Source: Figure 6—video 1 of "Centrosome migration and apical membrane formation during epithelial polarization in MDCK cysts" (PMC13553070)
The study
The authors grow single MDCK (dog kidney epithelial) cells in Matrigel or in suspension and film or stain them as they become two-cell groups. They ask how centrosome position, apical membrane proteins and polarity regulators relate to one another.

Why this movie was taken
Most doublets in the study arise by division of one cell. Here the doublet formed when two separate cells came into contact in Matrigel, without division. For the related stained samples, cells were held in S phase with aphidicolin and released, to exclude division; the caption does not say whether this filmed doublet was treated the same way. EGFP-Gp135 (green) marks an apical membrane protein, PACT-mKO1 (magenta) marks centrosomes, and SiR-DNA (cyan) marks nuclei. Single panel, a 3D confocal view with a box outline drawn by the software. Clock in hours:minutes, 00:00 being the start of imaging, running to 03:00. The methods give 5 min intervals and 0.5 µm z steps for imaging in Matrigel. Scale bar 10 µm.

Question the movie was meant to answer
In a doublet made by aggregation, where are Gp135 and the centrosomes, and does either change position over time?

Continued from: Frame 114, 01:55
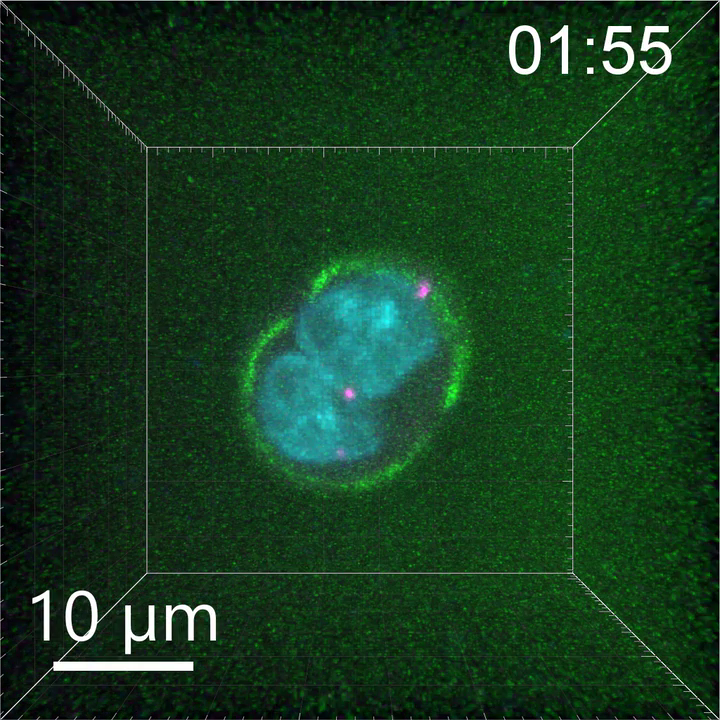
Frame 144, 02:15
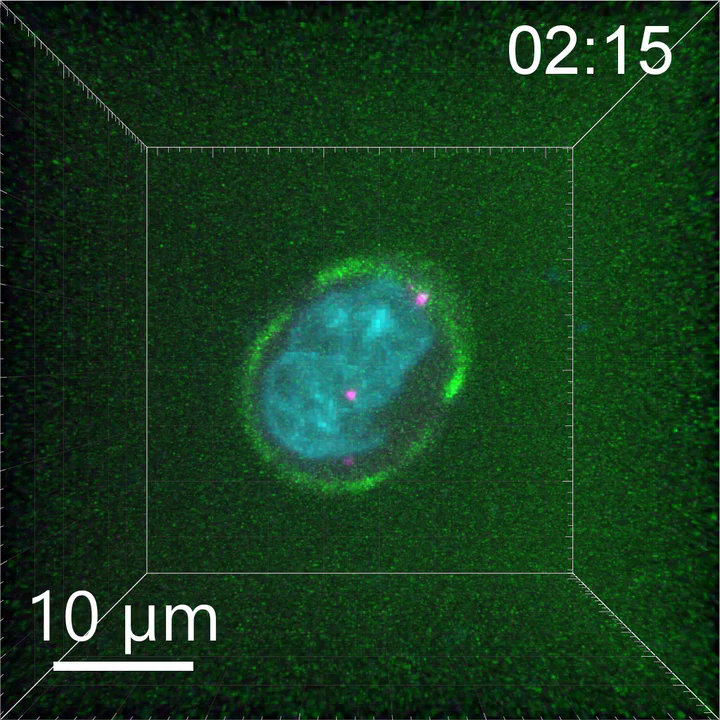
The lower cell's Gp135 cap is withdrawing from one contact margin, while the centrosomes keep their mismatched arrangement and polarity stays uninverted. From 02:05 to 02:15 the end of that cap beside the nucleus-free cytoplasm lost more than half its contrast, so most of this flank is now faint. The rest of the lower cap and the upper cap did not dim, which argues against bleaching. Local removal or spreading of apical protein could cause it, as could tilt of the doublet, because the nuclei overlap more and the notch between their outlines smoothed at the same time.

The lower cell's bright PACT spot still projects between the nuclei and ends within about 0.2 µm of where it began. The upper cell's spot takes steps of 0.4 to 1.5 µm, outward, along the rim, then inward, and finishes at nearly the same stretch of outer rim. A cortical hold or balanced microtubule pulling could explain this. Its dim companion is resolved again from 02:05, about 1.2 µm away, which further supports a loosely linked centriole pair. The lower cell's faint spot has left the nuclear edge for the outer cytoplasm, nearly 5 µm from the bright one, so it is probably not firmly attached to the nucleus.

No Gp135 band is visible in the open part of the contact.

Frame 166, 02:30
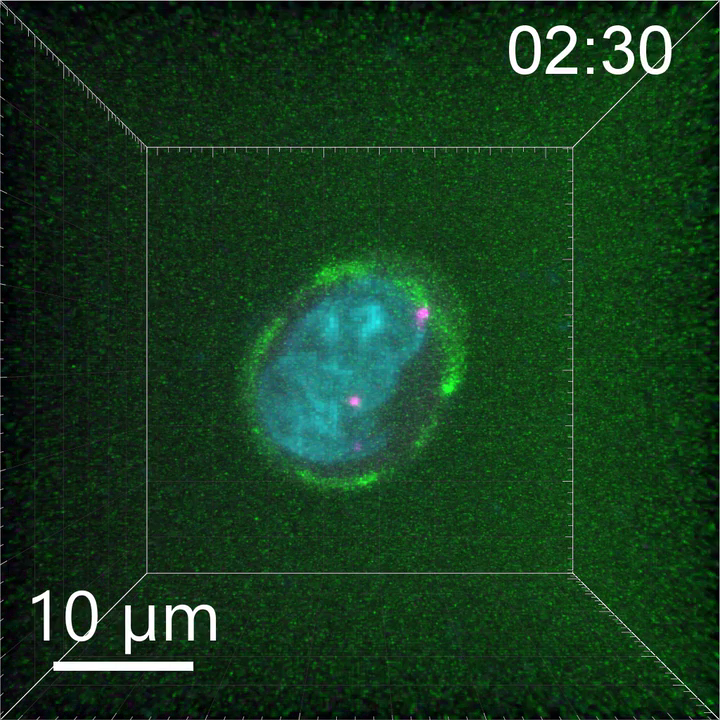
The upper cell is keeping its centrosome on the outer side, and Gp135 is now denser around it. The PACT spot swung about 1.3 µm out to the rim by 02:20, then came back against the nuclear edge, ending about 1 µm along the outer flank toward the nucleus-free side. Its dim companion changed sides and stayed within about 1.6 µm, as expected for a loosely linked centriole pair.

From 02:25 a Gp135 patch fills the formerly faint rim beside this centrosome, partly inside the diffuse outer edge. It could be folded membrane, a tilted cap or vesicles gathering under the surface, so the earlier mismatch between centrosome and dense Gp135 no longer holds as strongly.

The lower cell's bright spot moved only 0.5 µm and still projects between the nuclei; its faint spot closed from nearly 5 to about 3.3 µm, again projecting over the nucleus. The lower cap's end beside the nucleus-free cytoplasm stays faint, with one small isolated patch left on that flank, and no band is visible in the open part of the contact.

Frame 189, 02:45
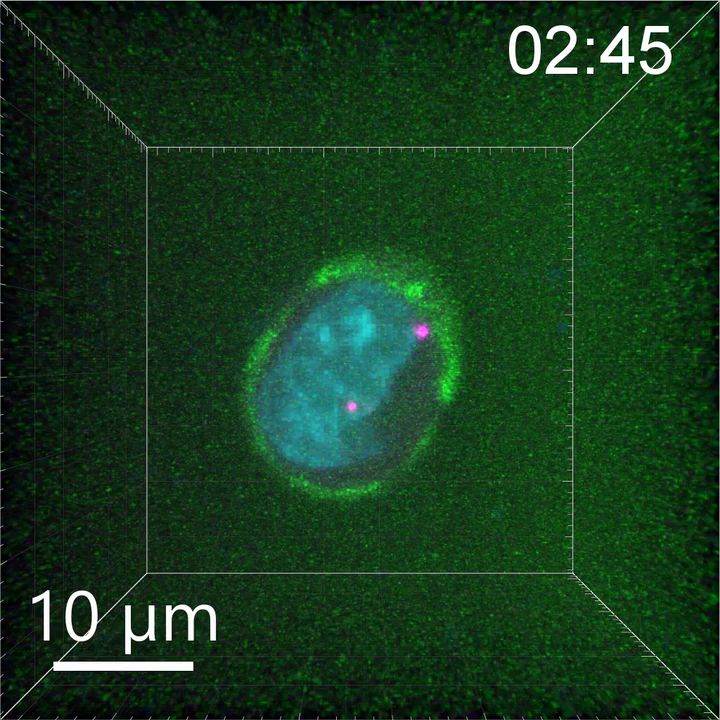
The lower cell's faint PACT spot has rejoined its bright one, so the two now behave more like a centriole pair. Their separation fell from about 3.3 to 1.5 µm by 02:35 and stayed near 1.3 µm, although the faint spot changed sides and is barely visible at 02:45. The bright spot held within about 0.4 µm. In other cultured cells in G1, the daughter centriole roams while the mother stays put near the cell centre, which would fit; a mobile PACT aggregate is still possible.

The upper centrosome remains on the outer flank. It went about 2.3 µm toward the nucleus-free cytoplasm by 02:35, mostly reversed, and is back at the nuclear edge, its companion no longer resolved. The chromatin foci moved much less, so the nucleus did not carry it.

The upper cap keeps a Gp135 clump about 3 µm from that centrosome, so the clump does not track it closely. Both caps persist outside, with no band at the contact.

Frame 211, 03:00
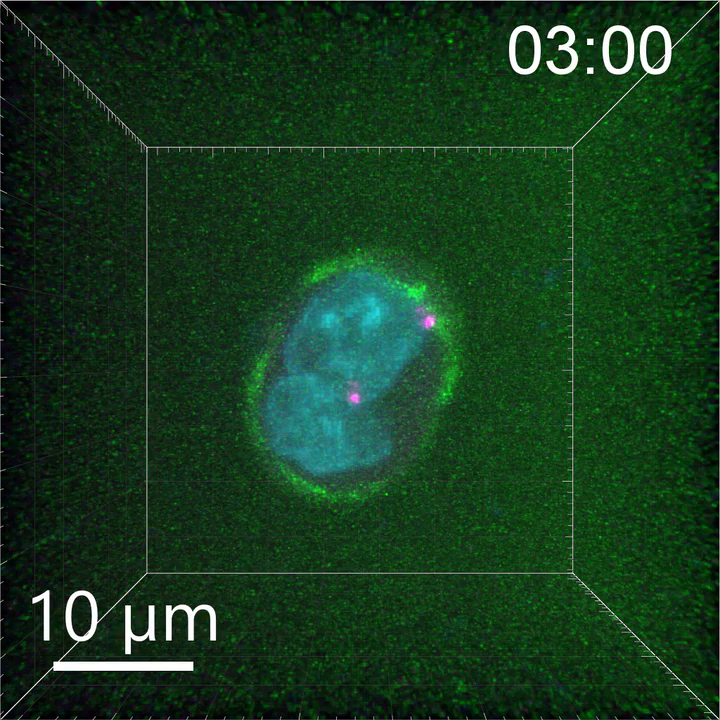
The doublet reaches three hours without visibly inverting its polarity: Gp135 still caps the outer surfaces, and no band or lumen can be seen at the contact. Gp135 is instead still retreating from one flank: the small patch beside the nucleus-free cytoplasm has gone, leaving roughly 9 µm of that side faint. The upper PACT spot held until 02:50, then moved about 0.9 µm out to the rim. Its companion is resolved again about 1 µm away, and the Gp135 clump is now about 2.3 µm from the bright spot, so centrosome and apical protein share the outer side loosely.

The lower bright spot shifted only about 0.7 µm and still projects where the nuclei meet. Its faint partner has changed sides but stays within about 1 µm from 02:55, which further favours a centriole pair.

The nuclei have become separately outlined, with the notch between them reopened, so the earlier smoothing was probably reversible nuclear movement or tilt, not permanent packing. In this one doublet, contact has been insufficient within three hours to draw both centrosomes or detectable Gp135 inward. In mouse embryonic stem cells contact can centre both centrosomes without division (PMC9753465), so MDCK cells may need a division-derived cue, or may simply invert more slowly.

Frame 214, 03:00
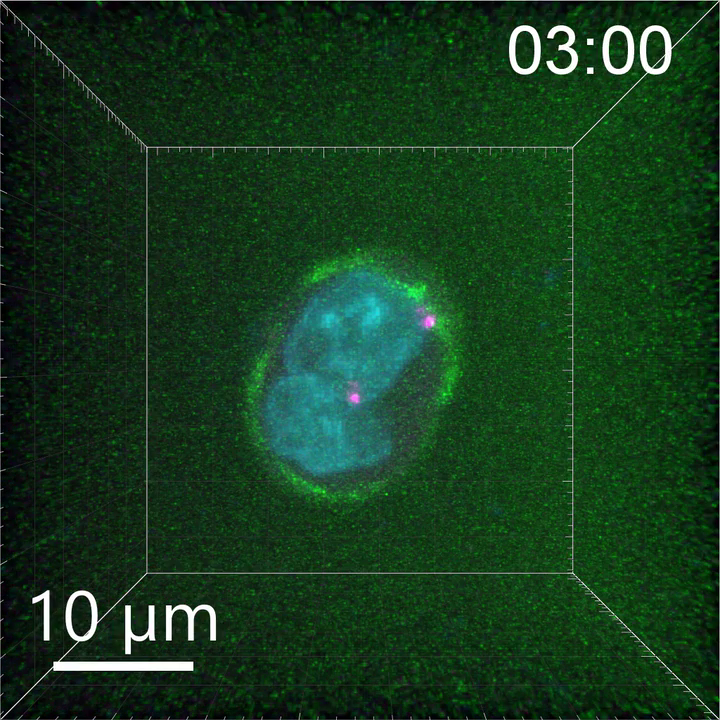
The doublet has not changed, because the clock still reads 03:00 and this is the same moment held on screen. It cannot show whether the final arrangement is stable or whether inversion would come later.

The held view does show that the nucleus-free cytoplasm beside the contact contains no Gp135-lined ring or dense cluster, so there is no sign of a lumen starting there. Where the nuclei overlap, their signal would hide faint Gp135, so a small inner pool there cannot be excluded. Both nuclei remain in interphase, and neither cell was seen dividing in the sampled frames, so no new midbody has supplied a cue.

Another caution applies to the inner centrosome. Its PACT signal lies where the two nuclei meet, beside the tip of the upper nucleus, and no membrane marker traces the boundary between the cells. Assigning it to the lower cell therefore rests on having followed it from the start, when it projected over that cell's nucleus. Its nearness to the contact could also be exaggerated by overlap in depth.

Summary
MDCK cells build a lumen by moving apical membrane from the matrix-facing surface to the cell-cell contact. In division-born doublets, earlier work shows vesicles delivering Gp135 to a midbody-marked site (PMC11609601, PMC4976216). In a division-born doublet filmed in the same study, Gp135 spans the contact by about 50 minutes after anaphase, with both centrosomes close to it. The doublet here formed by contact, so the pair shares no midbody.

At 00:00 both cells wear Gp135 on their free surfaces. The clock then jumps to 00:30 and 00:50, by which time they have packed into a rounder doublet with two outer caps separated by gaps at the contact margins; from about 01:35 it lengthens again. The centrosomes move more than the caps. The upper one wanders along the outer side of its nucleus, stepping up to about 3 µm in 5 minutes, and stays peripheral. The lower one shifts between its nuclear edge and the contact until about 01:35, then stays nearly still where the nuclei meet. Around 02:10 the lower cap fades at its end beside the nucleus-free cytoplasm, and from 02:25 Gp135 clumps near the upper centrosome, still on the outside. At 03:00 no Gp135 band or lumen is visible between the cells, and neither cell was seen dividing in the sampled frames. Contact alone did not visibly invert polarity in this time.

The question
Gp135 stays on the outer surfaces throughout (00:00, 00:50, 01:05, 02:15, 03:00). It redistributes within the caps but shows no detectable move to the contact. The movie answers this part clearly for the nucleus-free part of the contact in one doublet over three hours; from about 01:35 the overlapping nuclei could hide a faint pool in the rest.

The centrosomes are answered only partly. The upper one projects over its nucleus at 00:00, is on the outer side from 00:30 on, and changes position along it. The lower one projects over its nucleus at 00:00 and near the contact from 00:50, but its depth and the cell boundary are not resolved. The two bright spots remain roughly 7 to 10 µm apart in projection, farthest at about 02:00, without sustained convergence. One doublet cannot show what is typical, or what happens later.

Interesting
1. Gp135 leaves the flank over the nucleus-free cytoplasm. The gap there is about 2 to 3.5 µm wide from 00:50 to 01:20, about 4 µm at 01:30, and about 9 µm by 02:50. The other cap regions held their contrast until about 02:45, so bleaching alone is unlikely; a spreading contact, local removal of apical protein or tilt could cause it. Confidence is moderate that the flank fades, low for the cause. Test with E-cadherin and a uniform membrane marker, using Gp135 relative to membrane.

2. Each cell has a bright PACT spot and a fainter partner, whose separation varies (upper cell: about 1 to 3.4 µm, first resolved near 01:00; lower cell: about 5 µm at 02:15, about 1 µm at 03:00). In dividing cells of the same reporter line the two spindle poles also carry unequal PACT, so a bright and faint pair need not be an aggregate. A mobile daughter centriole is likely in the upper cell and less certain in the lower. Test with centrin, a mother-centriole marker such as CEP164, and a cell-cycle reporter.

3. A Gp135 clump appears within about 3 µm of the upper centrosome after 02:25. Apical vesicles might gather there, or the membrane might fold by chance. Confidence is low. Test with Rab11 imaging, nocodazole and centrosome removal across many doublets.

